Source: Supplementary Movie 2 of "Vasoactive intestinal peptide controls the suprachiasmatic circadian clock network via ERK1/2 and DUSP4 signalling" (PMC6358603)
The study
The authors keep slices of mouse suprachiasmatic nucleus (SCN, the central circadian pacemaker) in organotypic culture, add the neuropeptide VIP, and study its effects on circadian rhythms and the signalling behind them.

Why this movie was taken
It follows two reporters at once in one slice before and after VIP. CRE-Luc, delivered by lentivirus, is luciferase under a synthetic promoter with two CRE sequences; its bioluminescence reports CRE-dependent transcription. RCaMP, delivered by AAV, is a fluorescent sensor of intracellular calcium. The same field is shown twice, magenta above and green below. The colour key is not stated; the speckled magenta panel is probably the long-exposure CRE-Luc bioluminescence and the green panel RCaMP, but this is an inference. A "VIP" label marks treated frames; the dose for this slice is not stated. The methods give 2 images per hour (about 30 min exposure for bioluminescence, 200 ms for fluorescence). No clock or scale bar is visible.

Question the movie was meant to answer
How do CRE-dependent transcription and intracellular calcium behave over time in the SCN, and does either differ after VIP is added?

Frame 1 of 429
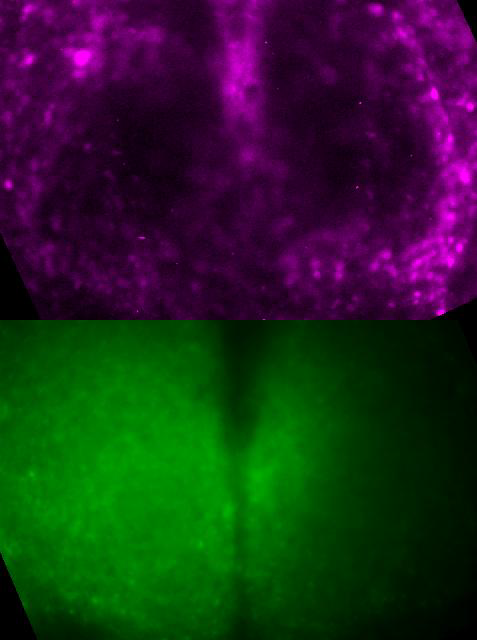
The slice holds the paired suprachiasmatic nuclei, which flank the third ventricle above the optic chiasm. In each neuron a transcription–translation clock, in which PER and CRY repress their own CLOCK/BMAL1-driven genes, times firing, calcium and cAMP. Calcium and cAMP feed back through CREB, which acts at CRE sites, including those in the Per genes. VIP from ventral core neurons acts on VPAC2 receptors, which mainly raise cAMP, and this coupling helps keep the cells synchronised. Added VIP will test whether that route shifts CRE-driven transcription and calcium together or separately.

No VIP label is present, so this is baseline. If the speckled panel is CRE-Luc, both nuclei are now transcribing weakly from CRE: their central and dorsal territories are dark, while cells in the surrounding hypothalamus, along the ventral margin and at the ventricular midline are brighter. The midline signal probably comes from ependymal or periventricular cells. The nuclei may be near a circadian trough, but sparse lentiviral transduction would look similar.

RCaMP instead fills the nuclei diffusely, sparing the ventricular cleft. Its left–right imbalance more likely reflects uneven AAV expression or illumination than different calcium levels. One frame cannot give the phase of either rhythm.

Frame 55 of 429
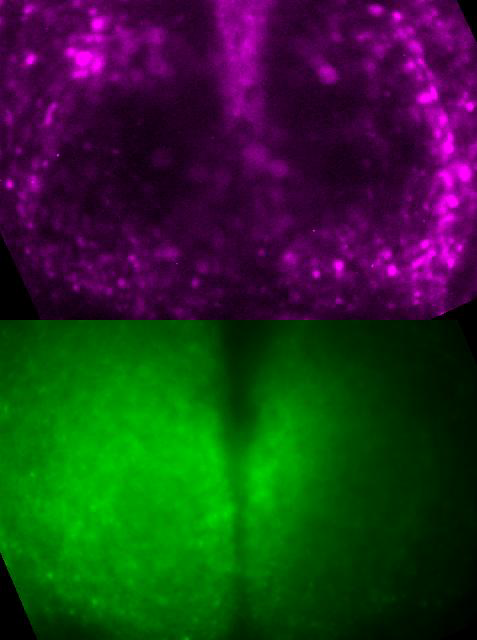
The slice runs through about one full circadian cycle without VIP, and calcium leads CRE-driven transcription. RCaMP rises across both nuclei to a high near frame 10, falls to a low near frame 28 and has almost regained its high by frame 55, so the cycle lasts a little over 23 h. CRE-Luc peaks near frame 16 and bottoms near frame 40, about 3 h after the calcium high and 6 h after the low. Calcium also led CRE-Luc in other SCN slices, by 1.7 h (PMC3666084), which fits calcium acting with cAMP on CREB; time to make and clear luciferase probably stretches the lag, especially on the way down. A shared clock driving both would look similar.

CRE-Luc swings most in lateral-rim and ventral cells, while the midline band barely cycles. The central nuclei stay dim at the peak, so frame 1 was not simply a trough, yet their faint signal still halves from peak to trough. Clock-timed CRE activity therefore reaches them too; sparse transduction or weak promoter activity there is likelier than silence.

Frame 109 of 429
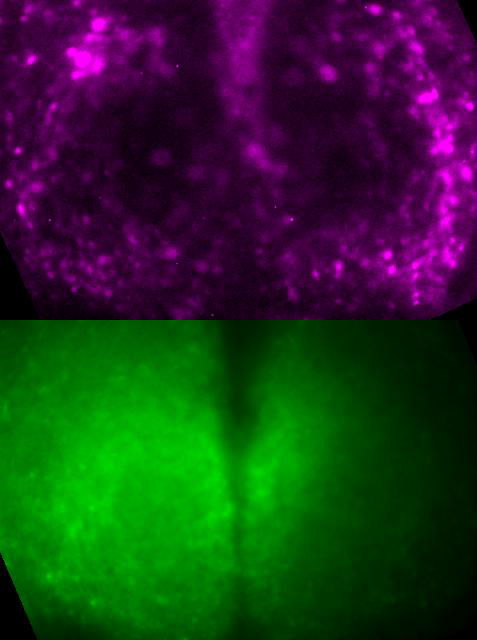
The untreated slice completes another circadian cycle, so both rhythms sustain themselves before VIP. RCaMP peaks near frame 58, drops to a low near frame 75, then climbs to its next high near frame 105, about 23.5 h after the last. CRE-Luc peaks near frame 64, is still fairly strong at frame 73 when calcium has already collapsed, and bottoms near frame 89. This repeat strengthens the case that calcium leads CRE-driven transcription by several hours, although luciferase lifetime probably adds to the delay.

The calcium swing is strongest in the nuclei, including the strip beside the ventricle, so it probably reflects clock-timed firing there. Cells are not all in the same phase. CRE-Luc peaks first in cells near the ventral midline and along the dorsal margin, then about 3–4 h later through the central nuclei, the lateral rim and the tissue just below the ventricle. RCaMP shows the same order with a smaller spread of about 2 h. The early ventral activity fits the phase wave reported in other SCN slices, which reaches the ventral core before the surrounding shell (PMC7341843). A few central cells light up around frames 64 and 109, so the central nuclei are sparsely active rather than uniformly dark.

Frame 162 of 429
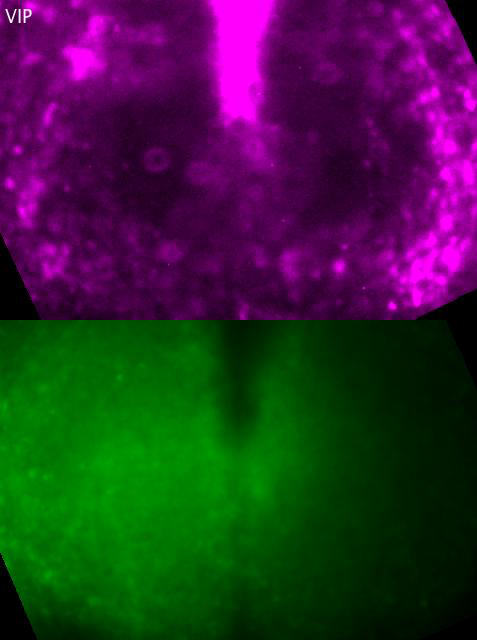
VIP raises CRE-driven transcription within its first hour without raising calcium. Before it is added, the slice completes a third cycle: RCaMP bottoms near frame 121, peaks near frame 150 and is already falling by frame 157, while CRE-Luc bottoms later, near frame 131.

The VIP label first appears at frame 160. In that frame CRE-Luc is already about 40% brighter along the ventricular lining, and by frame 162 it has more than doubled there, while the dim nuclear centres have gained roughly a third to a half and the bright lateral rim only about 15%. RCaMP keeps falling as it did a cycle earlier, so the drop needs no VIP effect. The split fits VPAC2 receptors driving CREB through cAMP and PKA, although a brief calcium transient could have been missed.

The midline, the least rhythmic region before, thus responds first and most, probably from VIP-sensitive ependymal or periventricular cells; a luciferin or medium effect cannot be excluded. Focus shifts abruptly at frame 158, probably as the dish is handled: many cells become rings and RCaMP loses about 12% in one step, so part of that drop is optical and single-cell changes across it are unreliable.

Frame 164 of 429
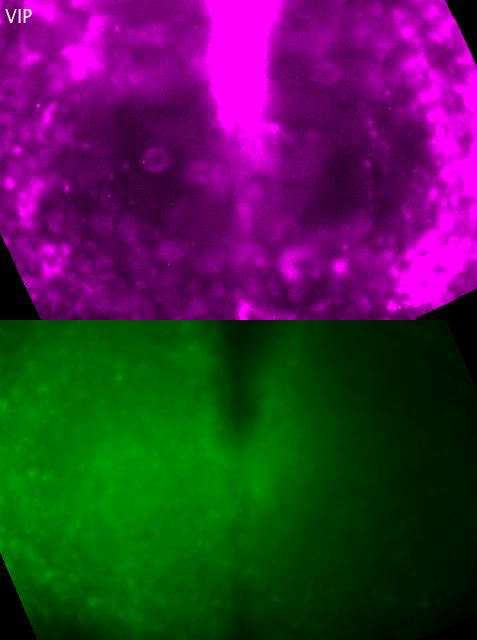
CRE-driven transcription is still climbing 2 h after VIP, while calcium stays almost flat. CRE-Luc brightens in both half-hour steps, so luciferase is being made faster than it is lost. This suggests the VIP signal is still acting, probably through sustained cAMP–PKA–CREB activity, with reporter build-up adding delay. RCaMP keeps nearly the same level and pattern in both nuclei, so no lasting calcium rise accompanies the increase; 200 ms samples could still miss brief transients.

The increase is uneven. Relative to its level before VIP, CRE-Luc has about tripled along the ventricular lining and in the tissue just below the ventricle, doubled in the tissue above the nuclei, and risen about 1.4- to 1.6-fold in the lateral rim and ventral cells that were brightest at the start. That argues somewhat against a uniform luciferin effect, though saturation of bright cells and uneven transduction also contribute. The central nuclei look faint, but their signal has also risen about 1.7- to 2-fold. They are therefore probably responding from a low baseline, with light scattered from bright neighbours adding an unknown share.

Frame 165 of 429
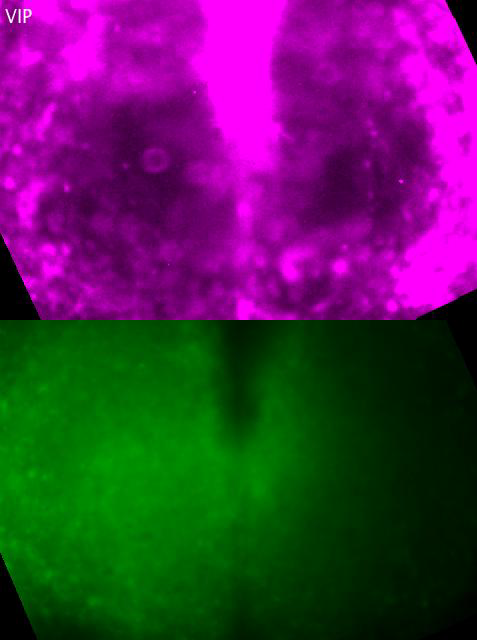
CRE-driven transcription keeps building over this half hour, at a circadian phase when it was falling toward its trough in the untreated cycles. VIP-evoked drive therefore still outweighs the clock's downswing, and luciferase is still accumulating. CRE-Luc intensifies along the ventricular lining, in the strand of cells just below it, and in a cluster at the ventral midline. The widening of the midline signal probably reflects more tissue and glow crossing the display limit, rather than activation spreading from cell to cell.

The less bright lateral rim also rises, so the response is bilateral. The central nuclei still look hazy, but they gain about a fifth to a quarter in this half hour, a rate similar to that of unsaturated tissue elsewhere. The ring-shaped cell in one of them gains about 15%, having risen ahead of its surroundings in the first hour. Such parallel rises suggest induction within the nuclei as well as scattered light, though one step cannot separate them.

RCaMP holds its level and pattern, so CRE activity is still rising without a matching sustained calcium rise. That remains consistent with a cAMP–PKA–CREB route, though cAMP is not measured here.

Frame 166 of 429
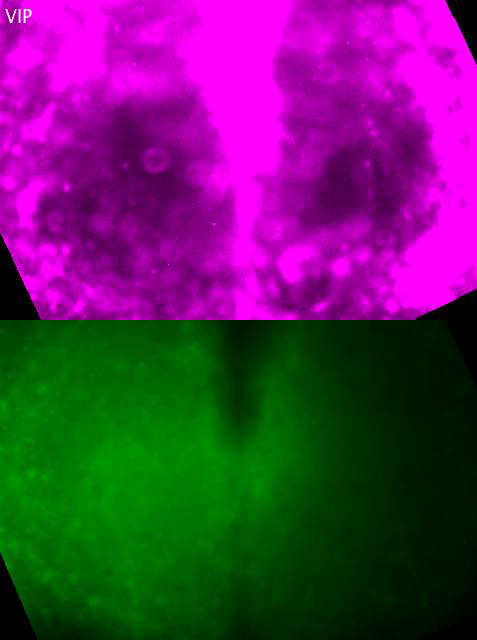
CRE-driven transcription is still accumulating reporter 3 h after VIP arrived, so new luciferase still outpaces its loss. The clearest gain is in the cells below the ventricle: their CRE-Luc signal was a broken strand half an hour ago and now reaches the display limit almost continuously to the ventral margin. Because cells all along this strand brighten in place, they are probably building up reporter in parallel, rather than passing activation down the midline.

The response includes tissue above the nuclei and a distinct patch of medial cells beside the ventricle's lower end. That patch was already visible and intensifies with its own outline, which suggests real induction within the medial nucleus rather than scattered light alone. The deepest central territories remain the dimmest tissue, yet they too gain about a fifth to a quarter in this half hour and now stand at roughly 2.4 to 3.5 times their level before VIP. Their darkness reflects a low start more than a missing response.

RCaMP is essentially unchanged in both nuclei, so the separation between CRE activity and sustained calcium persists.

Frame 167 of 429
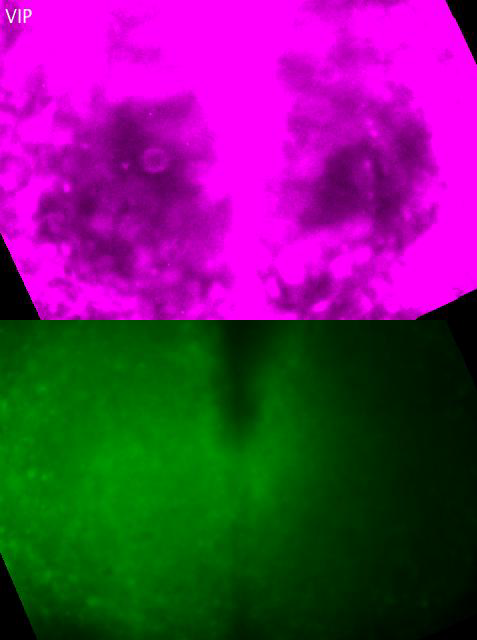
CRE-driven transcription makes its largest half-hour step so far in brightness, 3.5 h after VIP arrived, so luciferase production has not yet reached balance with loss. CRE-Luc now reaches the display limit across over a third of the slice, including much of the tissue above the nuclei, both rims and the ventral clusters. The medial patch beside the ventricle's lower end brightens in place until it merges with the midline. Crossing the display limit exaggerates this step: unsaturated tissue gains about 20–30%, much as in the previous half hour, so transcription need not have accelerated.

The dark centres look sharply bounded only because their neighbours have saturated. They rise at that same proportional rate, to roughly 3 to 4.5 times their level before VIP, and the ring-shaped cell gains about 15%. Low starting signal therefore explains much of their dimness. Sparse lentiviral transduction would produce it, and so could fewer receptive cells, because VPAC2-expressing cells map mainly to the dorsal, lateral and medial shell (PMC7341843).

RCaMP is unchanged, so sustained calcium still does not follow the CRE response.

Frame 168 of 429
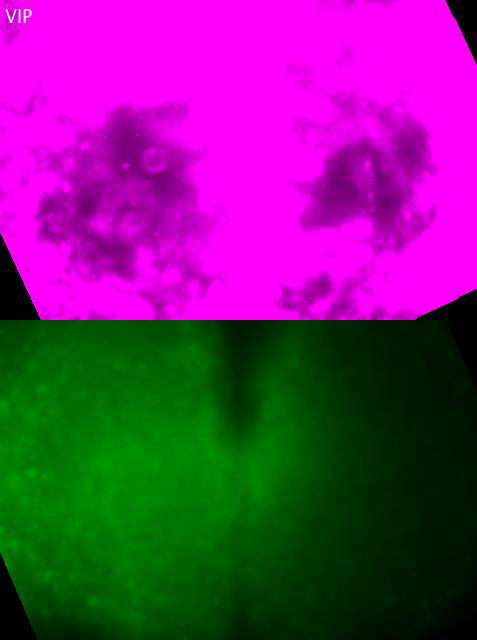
CRE-driven transcription keeps rising inside the nuclei as well as around them, 4 h after VIP arrived, so luciferase is still being made faster than it is lost. CRE-Luc reaches the display limit through much of the medial tissue on both sides of the ventricle, and the separate ventral clusters of one nucleus merge. Within the dim centres, discrete cells in the lower part of one nucleus and a small central group in the other brighten in place, faster in the first than the tissue around them. This points to local induction by neurons that probably carry less reporter or start from lower CRE activity.

The darkest territories gain about another 20–25%. Their even rise could be weak induction or light scattered from the intense surroundings. Saturation hides whether the brightest areas are still accelerating.

RCaMP keeps its level and pattern in both nuclei, so even this central CRE response lacks a sustained calcium rise.

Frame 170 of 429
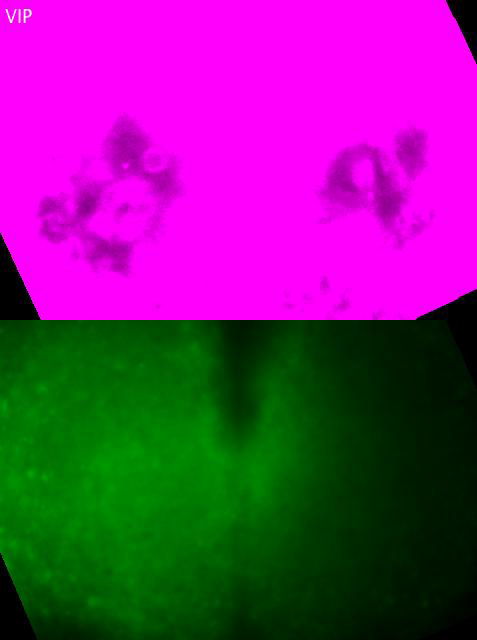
CRE-driven transcription climbs strongly in cells at the heart of both nuclei, 5 h after VIP arrived, so luciferase production still exceeds its loss. In one nucleus, the discrete central cells seen an hour ago brighten in place and join into a rounded patch that nears the display limit, more than eight times its level before VIP. In the other, a smaller central group strengthens while the tissue around it stays dimmer. Light scattered from the rim would fade inward, so these islands favour local induction.

At least some central cells therefore carry the reporter and respond vigorously, from a lower baseline. Their late saturation does not mean a delayed VIP response, because the dim centres have been rising since the first hour. The remaining dim pockets also lift, through weak induction, scatter or both.

RCaMP stays nearly flat. It reaches its low near frame 168, almost exactly one earlier cycle length after the last low, so the clock-timed calcium trough arrives on schedule while CRE activity departs from its usual decline.

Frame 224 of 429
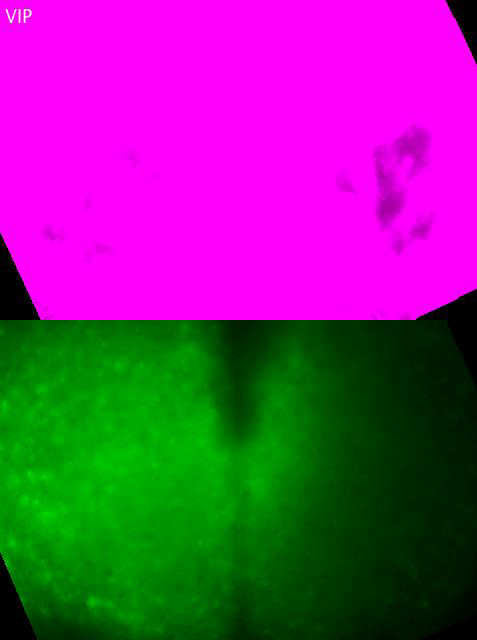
CRE-driven transcription stays strongly elevated for more than a day after VIP, while the calcium rhythm continues late, weakened and less uniform. CRE-Luc exceeds the display limit almost everywhere by frame 179. Dim pockets reopen in one nucleus from frame 206 and faintly in the other by frame 224, so the response is waning, though saturation hides its peak and any rhythm. Luciferase can persist from about 2 h to 2 days depending on luciferin (PMC5117186), so some of this signal may be stored enzyme.

RCaMP climbs to a high near frame 202, strongest beside the ventricle and around a dimmer centre, then falls gently to about frame 220. This high comes about 26 h after the last, against about 23.3 h before VIP, a delay of nearly 3 h; added VIP is known to delay SCN slices (PMC8081951). Its fall is less than half the size of earlier ones, mainly because the trough stays high. Tissue beside the ventricle peaks near frame 200 but the nucleus's lateral part near frame 206, where they once peaked within an hour of each other. Looser synchrony could therefore flatten the swing; a higher calcium baseline or accumulating sensor could also lift the trough.

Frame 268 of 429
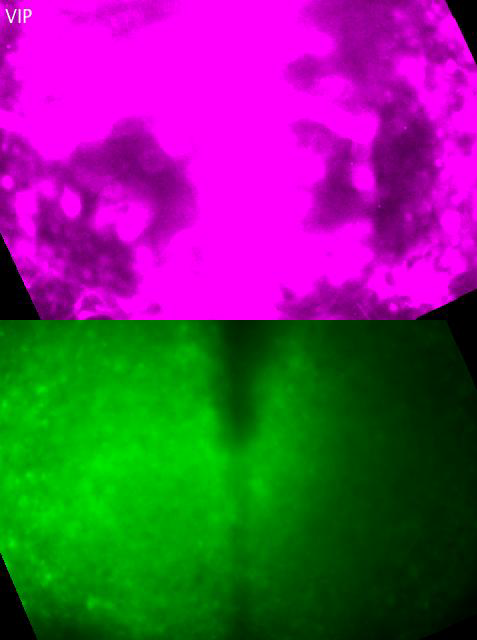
CRE-driven transcription is winding down slowly, while calcium completes another full but shallower cycle. CRE-Luc wanes over about 22 h, first in the central territories that brightened last, then toward the rims and above one nucleus. The midline and much of the ventral tissue stay above the display limit, and the rounded central cell group starts to break up only by frame 268. Where it can be measured, the signal takes about a day or more to halve, whereas central CRE-Luc halved in about 12 h during untreated downswings. Transcription is therefore probably weakening rather than switched off. VIP breakdown, VPAC2 desensitisation or falling luciferin could each contribute. The decline is smooth, with no clear circadian rise.

RCaMP peaks near frame 252, strongest in both strips beside the ventricle, then falls by frames 261–268. High and fall come about 24.5–25 h after the previous ones, still longer than the 23.3 h cycle before VIP, so the clock may be running slower rather than having shifted once. The medial strips peak near frame 249 and the lateral part of one nucleus near frame 257, a gap of about 4 h, so regional phases keep separating.

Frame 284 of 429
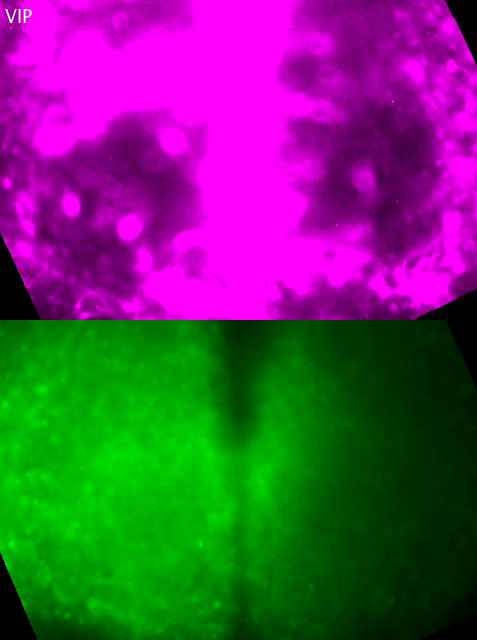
CRE-driven transcription keeps winding down over these 8 h while calcium passes through its trough and starts to recover. CRE-Luc falls slowly in most places: the saturated tissue above one nucleus recedes, and the central group of the other is reduced to a few isolated bright cells. The midline and ventral margin remain above the display limit. The steady loss needs no clock-timed downswing; fading VIP drive explains it.

One band of cells in the dorsal part of one nucleus behaves differently. It holds its brightness until frame 279, shrinks to a single rounded cell by frame 281, becomes a faint ring half an hour later and is gone by frame 283, while the cell below dims gradually. Losing at least half its visible signal within an hour is faster than luciferase turnover should allow, so cell death, rupture or loss of ATP is likely, though unproven.

RCaMP bottoms near frame 270 beside the ventricle but nearer frame 277 in the lateral part of the better-labelled nucleus, then rises modestly by frame 284, first medially. The calcium cycle thus continues, with its regions out of step, and still without CRE-Luc rising with it.

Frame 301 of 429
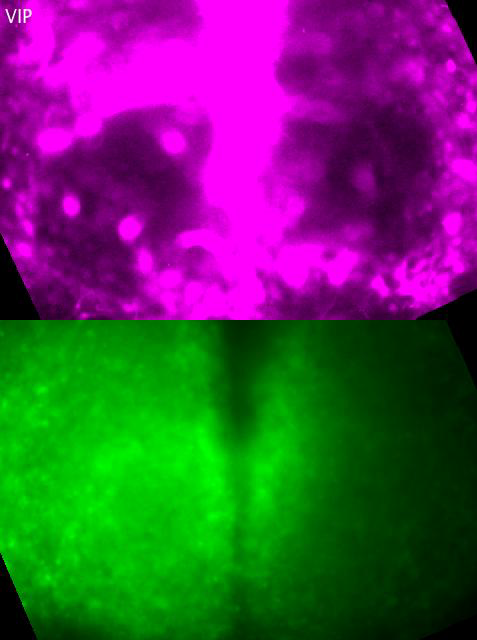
CRE-driven transcription keeps falling over these 8.5 h, even though calcium climbs to another high. RCaMP rises gradually in both nuclei, most clearly beside the ventricle and around the dimmer centre of one nucleus. The medial strips reach their high near frame 296 and the nucleus as a whole near frame 301, while its lateral part is still rising. These highs come about 24–24.5 h after the previous ones, about 1 h longer than the cycle before VIP, so the clock is still running but somewhat slower.

Before VIP, CRE-Luc recovered at about this calcium phase. Here it declines slowly until about frame 293, then faster. The midline narrows, and the ventral mass breaks up into separate cells. The loss of VIP-evoked drive therefore probably outweighs any clock-timed upswing, although falling luciferin could contribute. Saturation makes the late fall look more abrupt where tissue drops below the display limit.

Several isolated cells in one nucleus stay bright while the surrounding tissue dims, suggesting stronger persistent CRE activity or higher reporter load in individual cells.

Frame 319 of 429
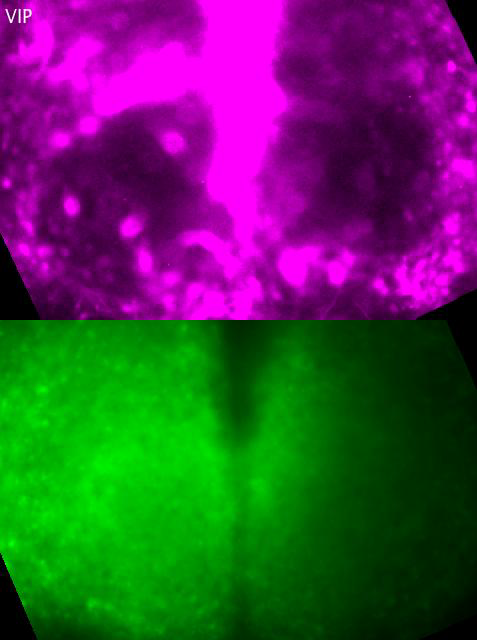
Calcium passes from its high toward another trough over these 9 h, while CRE-driven transcription keeps losing its VIP-evoked elevation. RCaMP in the strips beside the ventricle is already falling by frame 307, while the lateral part of the better-labelled nucleus peaks only near frame 309, more than 6 h after the medial strips. The whole-slice fall comes about 24.5 h after the last, as in the previous cycles and longer than before VIP. This repeat favours a lasting slowing on top of the first delay, with regions running at slightly different rates.

CRE-Luc falls most clearly through about frame 306, nearly stalls until about frame 316, then falls again. The medial patch beside the ventricle's lower end drops below the display limit, the ventral midline narrows and the faint central cell of one nucleus nearly disappears. The stall is small against frame-to-frame noise, so it is weak evidence for a clock-timed component.

Isolated cells in the other nucleus dim only slowly, and the upper midline stays saturated, consistent with local differences in persistent CRE activity or reporter load.

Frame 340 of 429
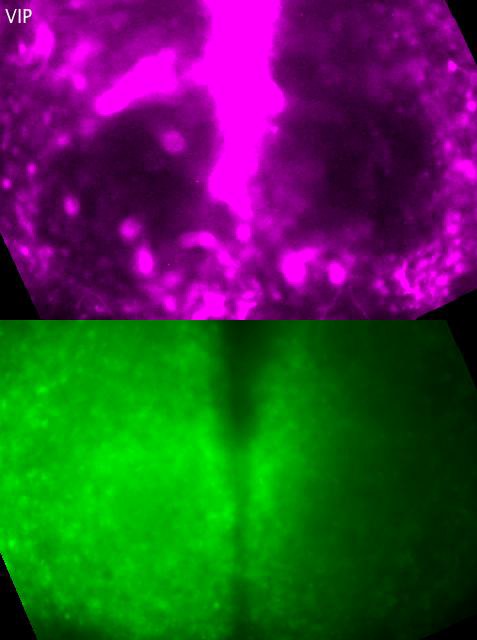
Calcium passes through its trough and climbs again over these 10.5 h, while CRE-driven transcription continues its slow decline. RCaMP bottoms near frame 321 in the strips beside the ventricle but near frame 330 in the lateral part of the better-labelled nucleus, then rises by frame 340, most clearly medially and around that nucleus's dimmer centre. The medial low comes about 25 h after the last. Medial cells therefore still cycle together days after VIP, but the swing is only about a third of its former size and the two regions are now about 4.5 h apart at the low.

CRE-Luc fades gradually. The tissue above one nucleus shrinks away from the midline, and the midline's ventral end retracts to leave a separate rounded cell. The waning VIP response accounts for this; before VIP, CRE-Luc was also low while calcium recovered, but no clear clock-timed dip is visible here.

Neighbouring cells differ: those on the dorsolateral border of that nucleus dim markedly, while an elongated ventral cell stays bright. Falling luciferin alone would not readily explain this, although saturation can hide losses in the brightest cells.

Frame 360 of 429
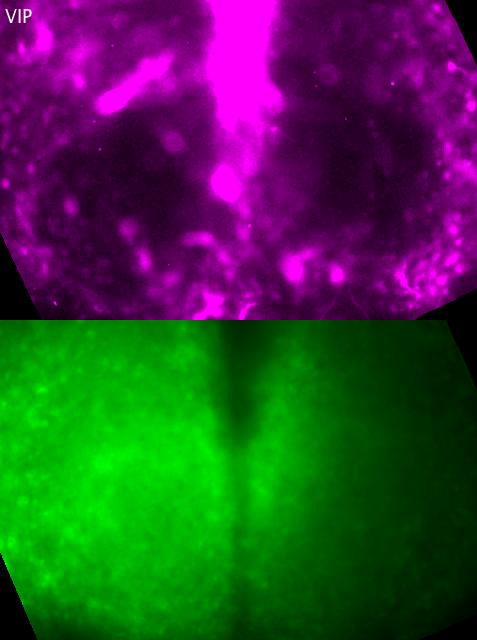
Calcium passes its high and begins another fall over these 10 h, while CRE-driven transcription continues to lose its VIP-evoked elevation. RCaMP peaks near frame 347 beside the ventricle and near frame 350 across the slice, then dims modestly medially, while the lateral part of the better-labelled nucleus is still at its high at frame 360. The whole-slice high comes about 24.5 h after the previous one. With a fourth cycle longer than the 23.3 h seen before VIP, a slower clock explains the timing better than a single phase shift, and the medial-to-lateral gap has reached about 7 h.

CRE-Luc shows no general upswing at the calcium high. The lower midline drops below the display limit after about frame 347, isolating a rounded cell or small cluster that stays saturated. Ventral cells of one nucleus dim steadily, while the other's ventrolateral rim falls only slightly. Clock-timed recovery in that rim could offset the decline, though local reporter load is also possible. A faint ring-shaped cell emerges dorsally there from about frame 353, near a cell that cycled before VIP, so it is probably unmasked as surrounding haze fades rather than newly activated.

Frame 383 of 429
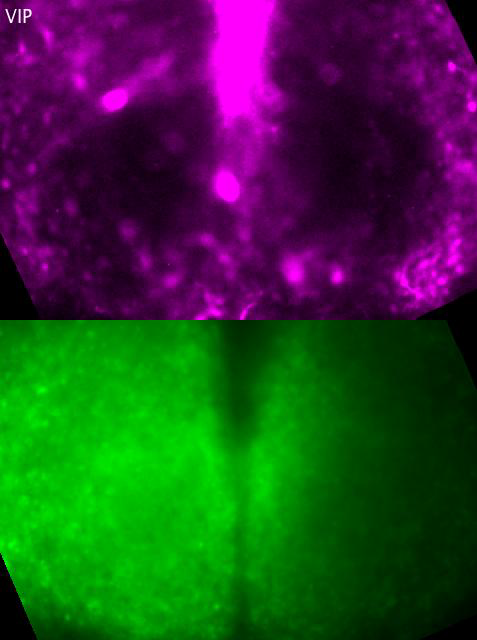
Calcium passes through a shallow trough and starts to recover over these 11.5 h, while CRE-driven transcription keeps winding down. RCaMP is lowest near frame 368 beside the ventricle and near frame 374 across the slice, about 25 h after the last whole-slice trough. The lateral part of the better-labelled nucleus bottoms only near frame 381, when the medial strips are already rising. The small swing therefore reflects, at least partly, weaker synchrony between regions whose rhythms now partly cancel; weaker rhythms within cells and accumulating sensor could add to it.

CRE-Luc fades steadily rather than in a sudden step. The elongated signal above one nucleus shrinks to a single rounded cell, the midline retracts dorsally, and the ring-shaped and ventral cells of that nucleus dim. VIP-evoked drive is therefore probably still waning.

The other nucleus's ventrolateral rim holds until about frame 376, then starts to dim. That pause across the calcium fall could be a small clock-timed component lagging calcium, or simply persistent CRE activity or high reporter load. A ring-shaped cell beside the midline is probably unmasked by the receding glare.

